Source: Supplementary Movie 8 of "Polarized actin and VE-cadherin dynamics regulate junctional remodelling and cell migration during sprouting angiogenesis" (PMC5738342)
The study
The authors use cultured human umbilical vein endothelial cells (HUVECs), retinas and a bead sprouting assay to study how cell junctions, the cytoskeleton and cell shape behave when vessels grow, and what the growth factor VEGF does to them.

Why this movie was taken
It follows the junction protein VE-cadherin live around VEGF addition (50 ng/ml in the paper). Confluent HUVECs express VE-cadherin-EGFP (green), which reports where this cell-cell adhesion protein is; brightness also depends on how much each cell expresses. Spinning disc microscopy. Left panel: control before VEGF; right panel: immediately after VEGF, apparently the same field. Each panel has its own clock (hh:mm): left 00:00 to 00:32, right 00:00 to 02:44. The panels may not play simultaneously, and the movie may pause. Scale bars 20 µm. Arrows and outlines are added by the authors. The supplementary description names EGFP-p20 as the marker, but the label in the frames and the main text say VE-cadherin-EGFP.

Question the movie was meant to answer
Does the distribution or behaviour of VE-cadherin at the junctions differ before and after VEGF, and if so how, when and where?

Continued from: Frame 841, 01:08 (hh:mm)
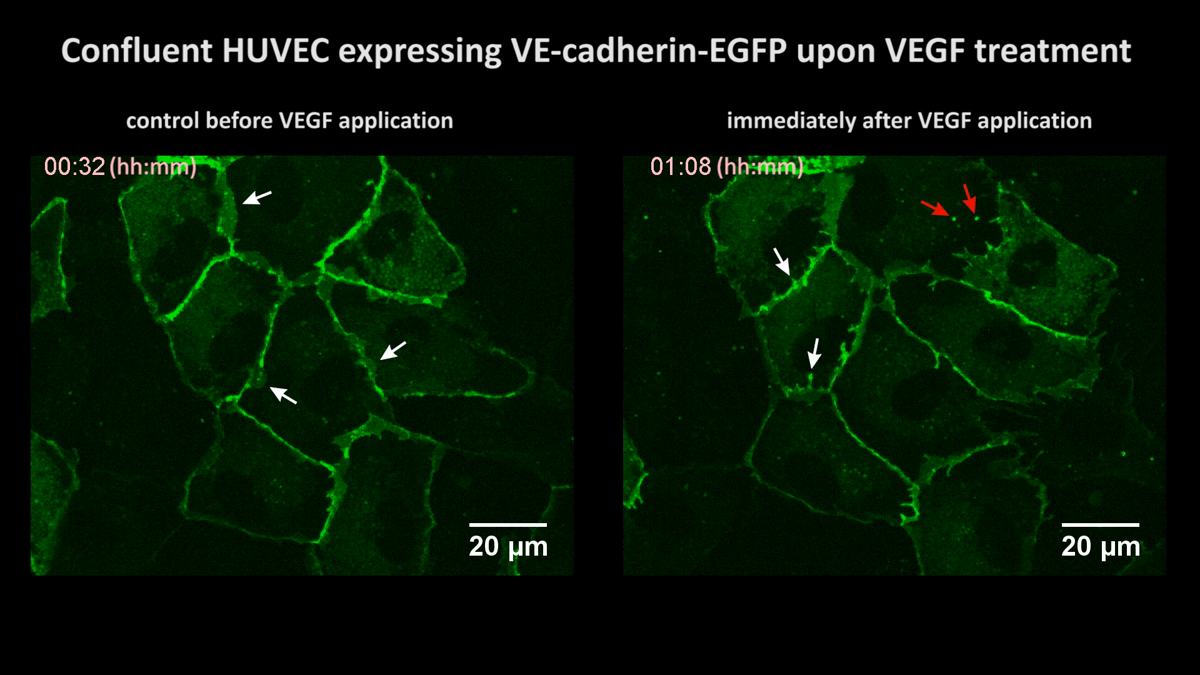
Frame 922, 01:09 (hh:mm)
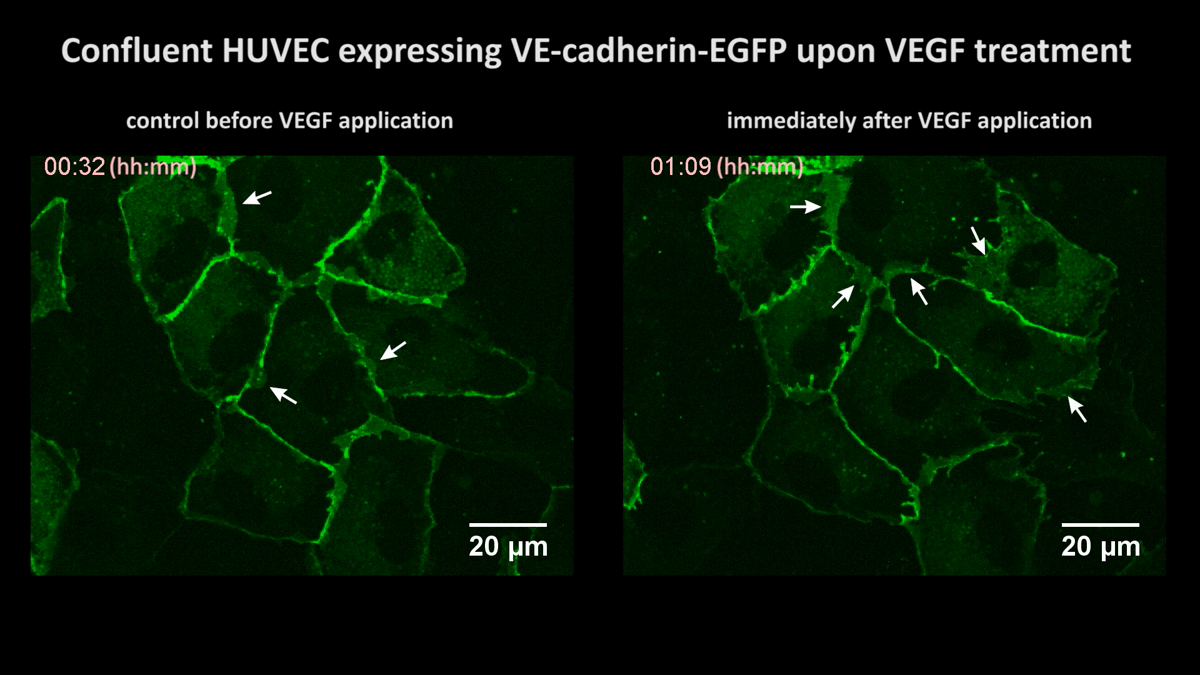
Over this minute the junctions barely move, but the cells are holding broad VE-cadherin sheets at several borders at once: beside the upper-left cell, around the upper vertex and down the adjoining border, at the elongated cell's upper tip, along its lower free-looking edge, and across the upper-right cell's left side. In these areas, outlined by the authors, VE-cadherin is spread faintly over an area instead of packed into a line. In other endothelial work, Arp2/3-driven lamellipodia produce such plaques where they overlap a neighbour (PMC7815704). The plaques could keep neighbours attached while each cell advances.

The upper-left cell's sheet is somewhat wider than its pre-VEGF counterpart, on average about 5.5 versus 4.3 µm. The control's corner plaque, however, covered about 100 µm², so sheet size alone does not set VEGF apart; the number held together here is the stronger hint, and it is one time point.

The upper-right cell's spiky edge borders one of these areas, so its VE-cadherin may be dispersed through an overlap instead of being internalised. The detached puncta remain in place.

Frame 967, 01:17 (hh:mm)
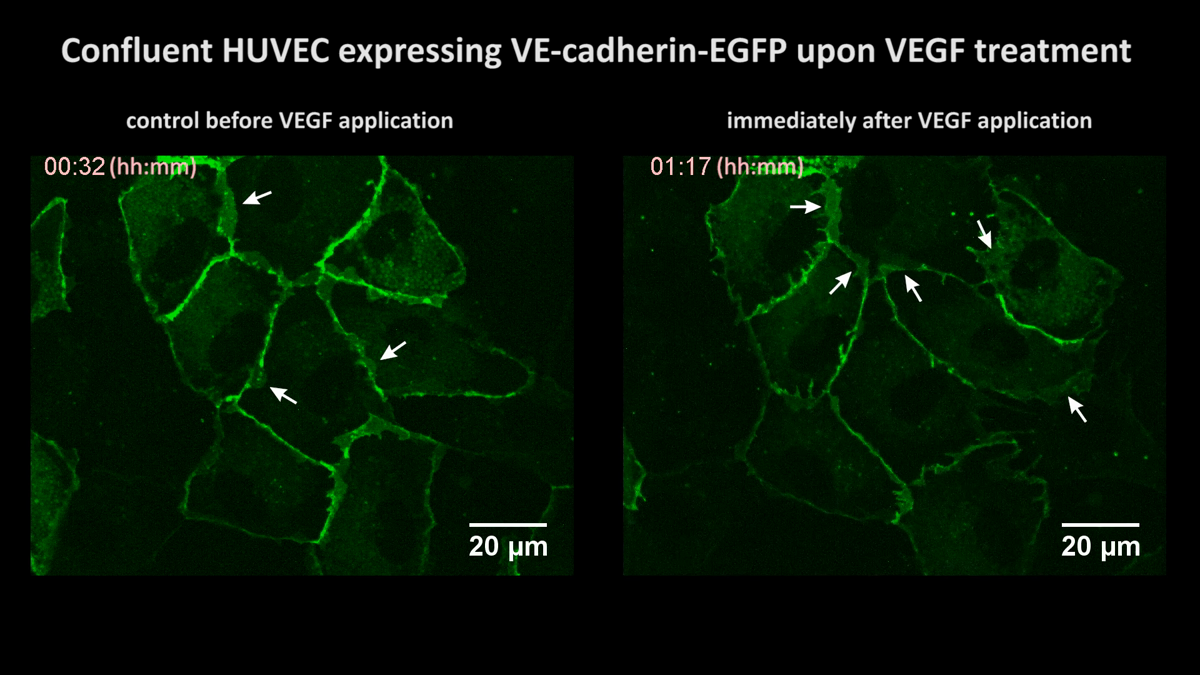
The cells now resolve several VE-cadherin sheets within minutes of one another, so many overlaps are temporary. The sheet beside the upper-left cell narrows and gains a toothed edge by 01:17. Along the right border of the cell beneath it, the broad band gathers into a narrow line with clusters by about 01:13. Below the short lower border of that cell, the faint sheet retreats from about 01:10 while the inward spikes there become more distinct, consistent with bonded membrane being left behind. Below the central cell, the lower cell's corner plaque opens into a small loop around 01:15, then becomes a thin seam. Cadherin loss without membrane withdrawal is also possible.

The upper-right cell is beginning to pull back. Relative to the detached puncta, which barely move, its fringe retreats by about 5 µm, and at the adjoining vertex with the elongated cell a dark hole rimmed by VE-cadherin appears at about 01:12 and reaches 4 µm by 01:17. The dim neighbour could fill it. Sheets at the elongated cell's upper tip and the upper-right cell's left side remain, so resolution is local.

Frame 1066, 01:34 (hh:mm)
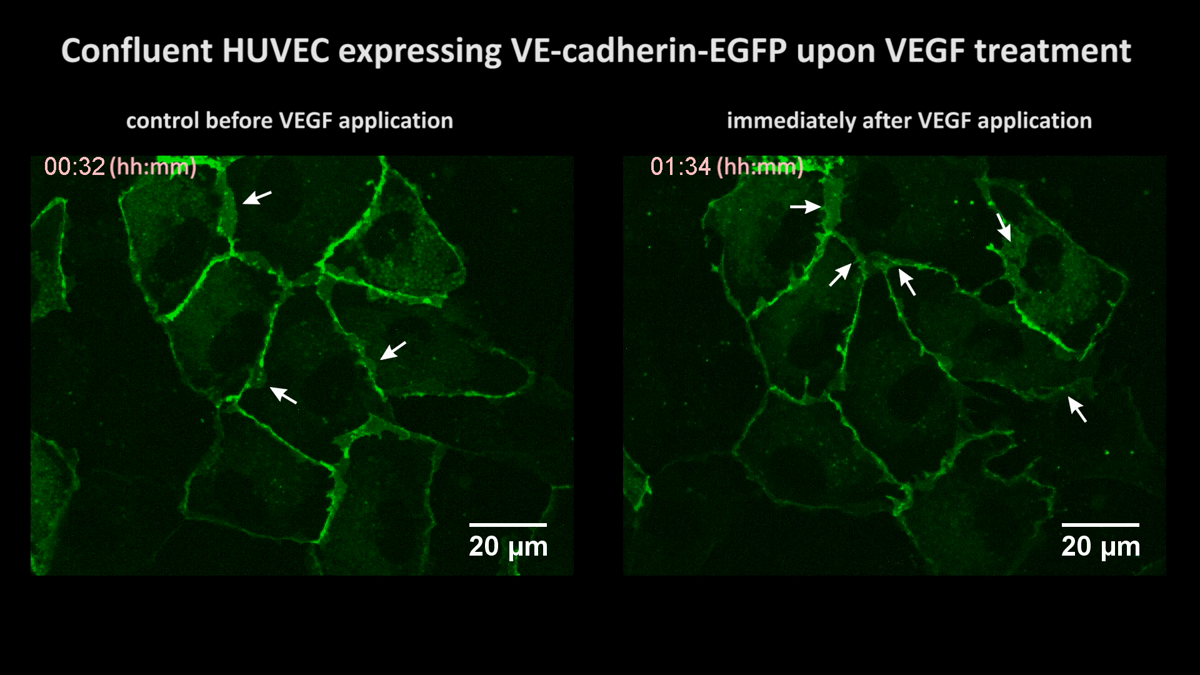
The upper-right cell keeps pulling its left side away from its dim neighbour, and its contact with the elongated cell is being rebuilt. Its spiky fringe gathers into a bright VE-cadherin tuft by about 01:26, probably because VE-cadherin left by the withdrawing overlap is drawn together. The dark loop at the adjoining vertex widens steadily from about 4 to 8 µm by 01:34. It could be a gap, but an unlabelled neighbour or overlapping membranes could fill it. The two detached puncta stay put as that edge recedes, so they are probably no longer tethered to it.

Elsewhere, the sheet beside the upper-left cell stays narrow and toothed until about 01:28, then reforms as a smooth plaque by 01:34. Sheets at the elongated cell's upper tip and lower edge meanwhile condense towards lines. Most inward spikes at the lower border of the cell under the upper-left cell shorten, but one finger stays long. The same border can therefore alternate between overlap and condensed junction, though similar cycling before VEGF keeps causation open.

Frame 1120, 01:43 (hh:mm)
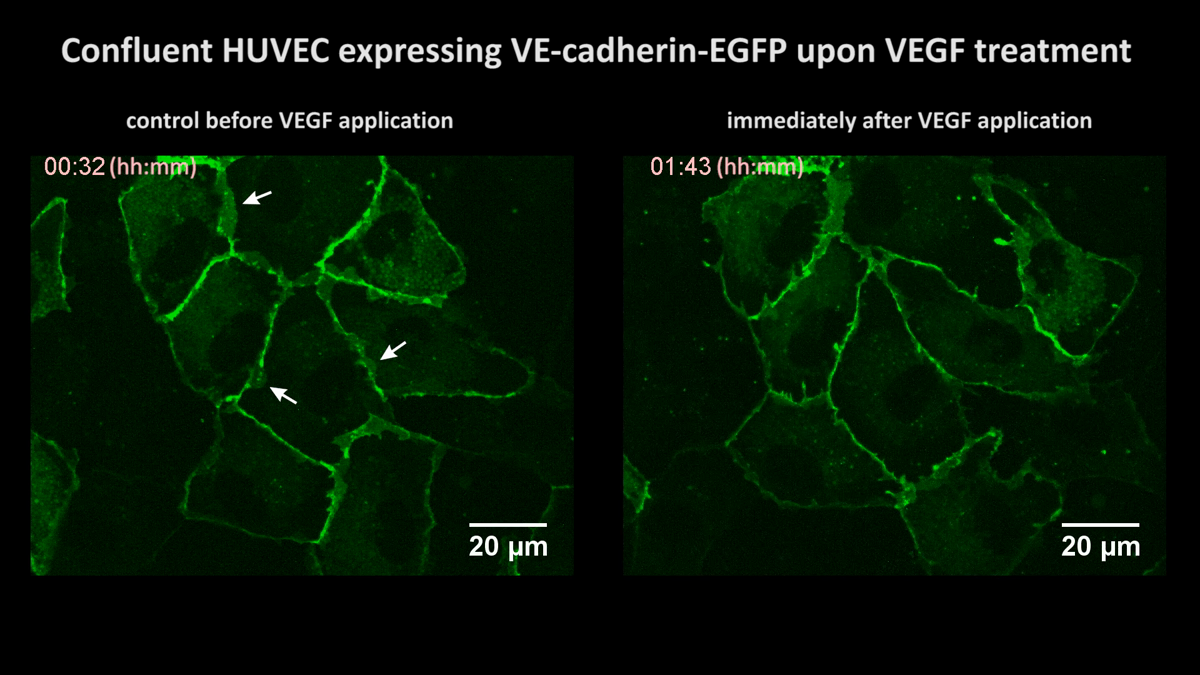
The upper-right cell keeps retreating from its dim neighbour, and the VE-cadherin bridge over the loop at its lower-left vertex gives way. The loop is still closed at 01:36, but its upper rim is beaded at 01:37 and open by about 01:39, leaving its interior continuous with the neighbour's territory. This weakens my candidate-gap reading: the dim cell probably already filled the loop beneath a stretched tether, though unlabelled membrane prevents certainty. The tuft on the retreating edge lengthens into a bright club, likely adhesive membrane left behind and loaded with clustered VE-cadherin, while the detached puncta hardly move.

Elsewhere the cells condense overlaps. The faint sheet at the upper vertex shrinks into narrow borders by 01:43, and the spurs on the central cell's left border shorten to low bumps. The long-lived finger at the lower border of the cell under the upper-left cell begins to shorten at about 01:43. The upper-left cell's sheet instead stays broad, with teeth on its inner side, so spreading and condensation remain locally controlled rather than synchronised across the monolayer.

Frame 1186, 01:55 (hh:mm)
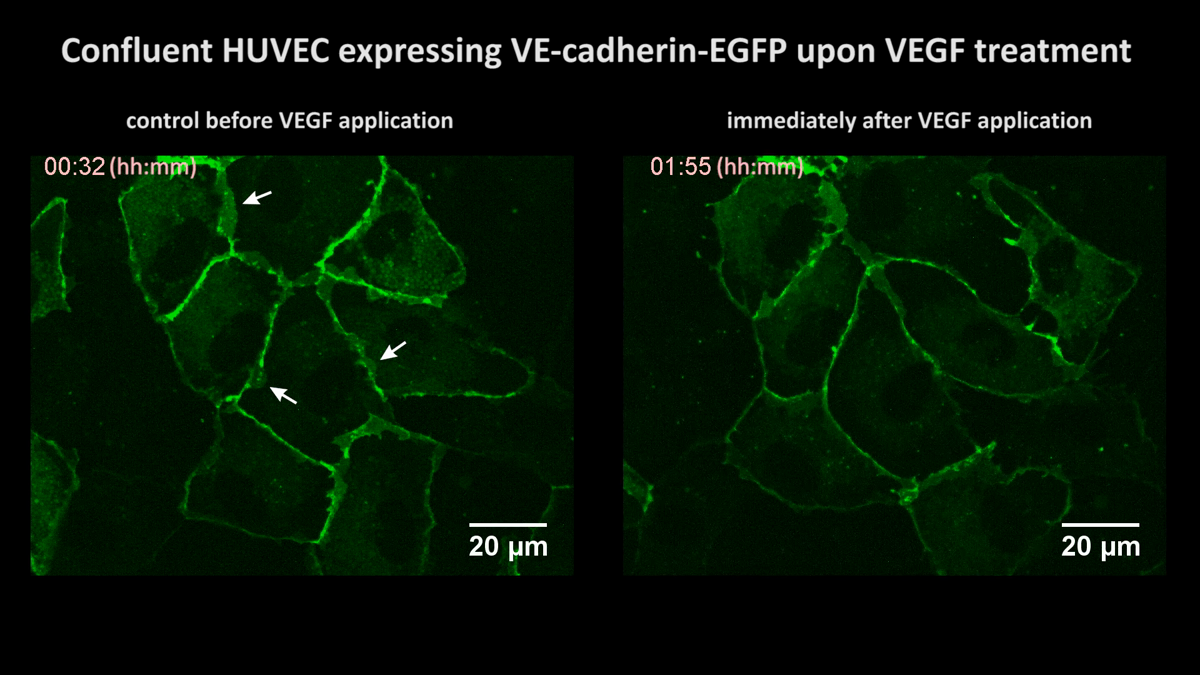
The upper-right cell is pulling apart its junction with the elongated cell, while several other borders tighten into smooth lines. Their shared VE-cadherin line is continuous until about 01:45. From 01:47 its end nearest the dim neighbour breaks up, and by 01:53 to 01:55 bright, wedge-shaped clusters and thin strands span dark openings a few micrometres wide. Contraction in the retreating cell probably gathers VE-cadherin where bonds still hold, leaving stretched tethers between them. These openings may be small gaps, but the dim neighbour could again occupy them, as it probably did the earlier loop.

The elongated cell's upper border meanwhile loses most of its teeth and bows into a smooth arc. At the lower edge of the cell beneath the upper-left cell, the last long finger sinks back into the border by about 01:46 without shedding a visible punctum, so reabsorption is an alternative to fragmentation; a faint sheet spreads beneath that edge from about 01:49. Sheets also persist beside the upper-left cell and broaden near the upper vertex. Spikes are therefore a passing junction state, not a steadily accumulating effect of VEGF.

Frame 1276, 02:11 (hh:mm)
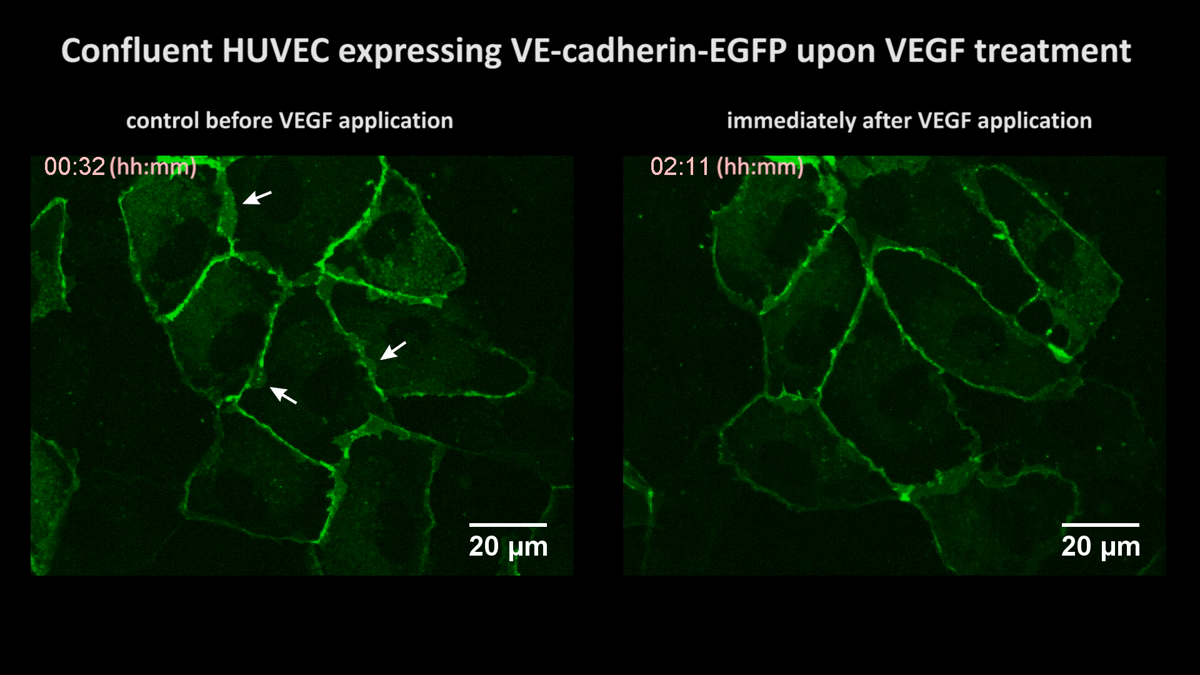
The upper-right cell now holds the elongated cell mainly at one bright VE-cadherin cluster near its lower tip, while the rest of their former junction stays open. The openings round up, and the largest reaches about 9 µm by 02:11, rimmed by strands. Stretched, retracting membrane would give this shape; a dim neighbour filling the space remains as likely as a true gap. The club on the retreating edge shortens and lies back against it by about 02:08.

The detached puncta now end. The outer one breaks into faint specks at about 01:57 and is gone within minutes, as fragmentation or quenching of EGFP in an acid endosome would cause. The inner one is reached by the upper-right cell's advancing upper edge by 02:05 and can no longer be told apart by about 02:10.

Elsewhere the cells rebuild overlaps. Below the central cell, the spiky seam spreads into a plaque up to 5 µm wide by 02:05. The border below the cell under the upper-left cell regains spikes, then broadens beneath them by 02:08; its link to the central cell's border lapses over about 3 µm around 02:04 to 02:07. The upper-left cell's sheet narrows.

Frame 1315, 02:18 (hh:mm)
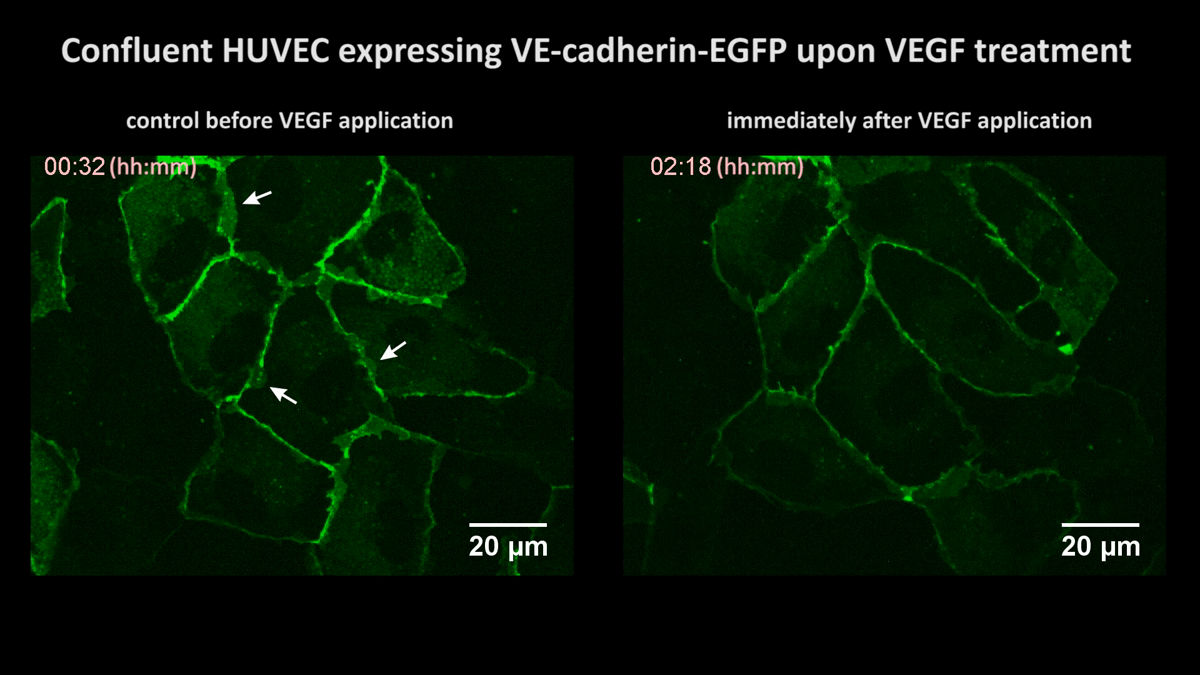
The upper-right cell narrows its attachment to the elongated cell still further. The smaller of the two openings at their contact closes up, from roughly 5 to 6 µm at 02:11 to about 3 µm at 02:18, while the larger grows to about 10 to 11 µm. The VE-cadherin strand dividing them draws into a compact punctum on the retreating cell's side, and its lower part is hard to trace by 02:17 to 02:18. The bright cluster near the elongated cell's lower tip meanwhile compacts from a smear into a nearly round spot, as expected if the surviving bonds and membrane are being drawn together. A strand across the top of the larger opening persists, so separation is incomplete, and a dim neighbour may still fill the space.

Elsewhere, the plaque below the central cell stays broad for these seven minutes. The spikes below the cell under the upper-left cell shorten slightly while the faint band beneath them remains, supporting continued overlap there rather than immediate condensation. Overall dimming is probably bleaching or focus drift, so it does not show cadherin loss.

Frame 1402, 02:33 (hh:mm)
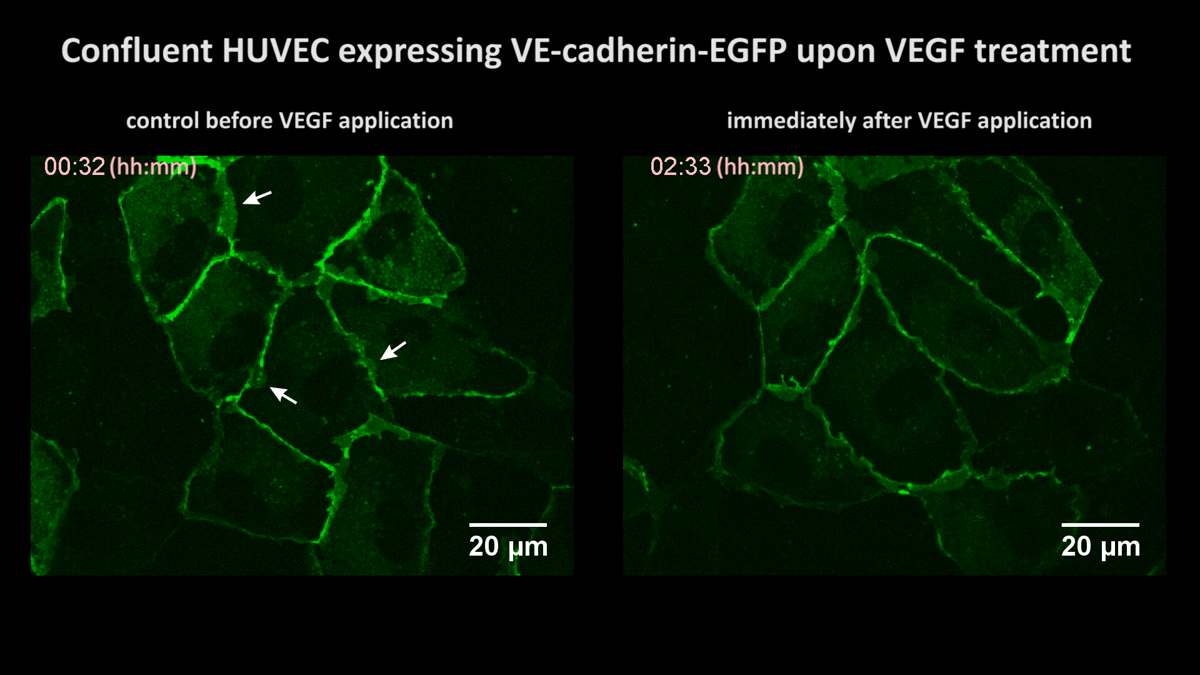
The upper-right cell breaks its upper bridge to the elongated cell and keeps loosening its grip, while several neighbours condense their overlaps. The VE-cadherin strand across the top of the opening thins from about 02:25 and parts between 02:30 and 02:33, leaving a short stub on each cell. The compact cluster at their last strong contact shifts with the upper-right cell from about 02:23 and by 02:33 is a bright streak along that cell's edge, while a faint VE-cadherin sheet about 5 to 7 µm across spreads at the elongated cell's tip. That sheet still links them, so complete detachment is not shown.

Beneath the cell under the upper-left cell, the faint sheet keeps spreading until about 02:28 and then shrinks toward a bright line, while two fingers above it lengthen and one forks. This again fits overlap withdrawing and leaving bonded fingers. The adjoining central-cell border turns from smooth to bumpy, and the broad plaque below that cell narrows.

The overall signal recovers at 02:33, so the earlier dimming was largely focus drift, which bleaching could not reverse; small brightness gains here are therefore not evidence of cadherin recruitment.

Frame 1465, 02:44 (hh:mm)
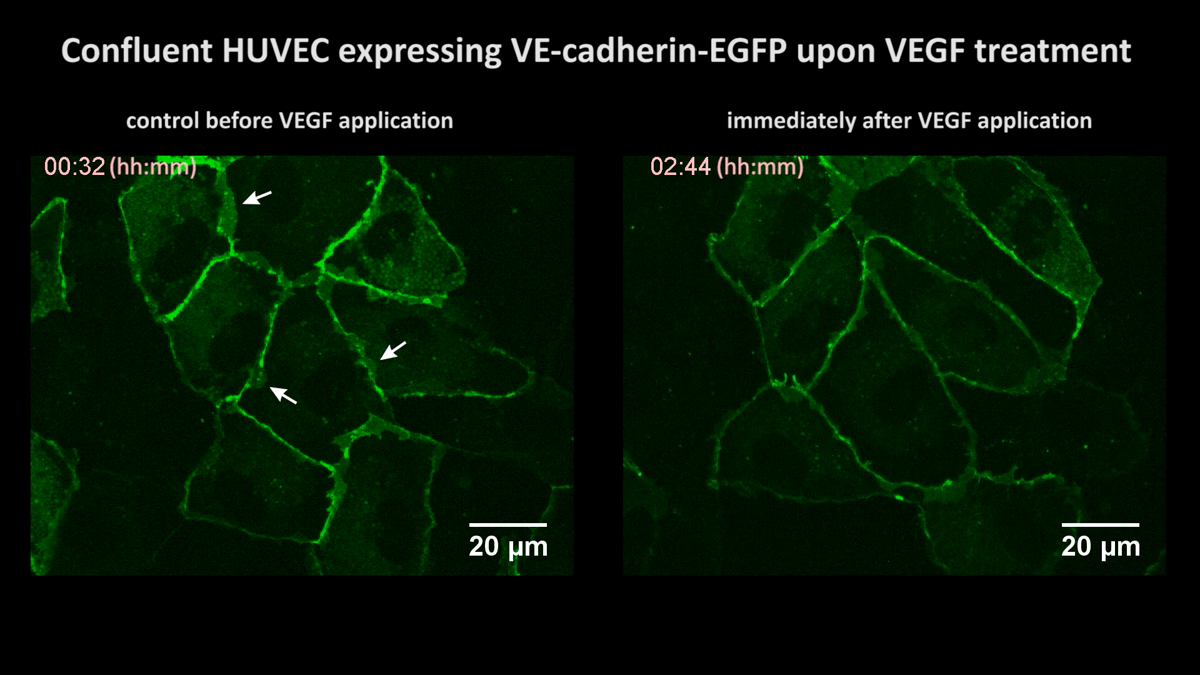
At the end of the sequence, the cells are still cycling between overlap and condensed junction almost three hours after VEGF. The faint VE-cadherin sheet at the upper vertex broadens gradually into a triangular plaque, and the faint patch at the elongated cell's upper tip grows to about 6 µm by 02:40, as expected if lamellipodia are renewing overlap there. Below the cell under the upper-left cell, two fingers persist above a small sheet, while the bumpy border between the central cell and the cell below straightens.

The upper-right cell absorbs the stub of its broken bridge and straightens its notched left edge by about 02:42, probably under tension along that edge. Its VE-cadherin streak shifts away from the elongated cell's tip, yet a thin link beside the faint sheet persists, so they never visibly detach completely.

Overall, VE-cadherin shifts locally among sheets, spikes and lines rather than being lost across the monolayer. Border branching has returned to about its pre-VEGF level. A transient rise in remodelling after VEGF is suggested, but the short control and absence of parallel untreated cells leave causation unproven.

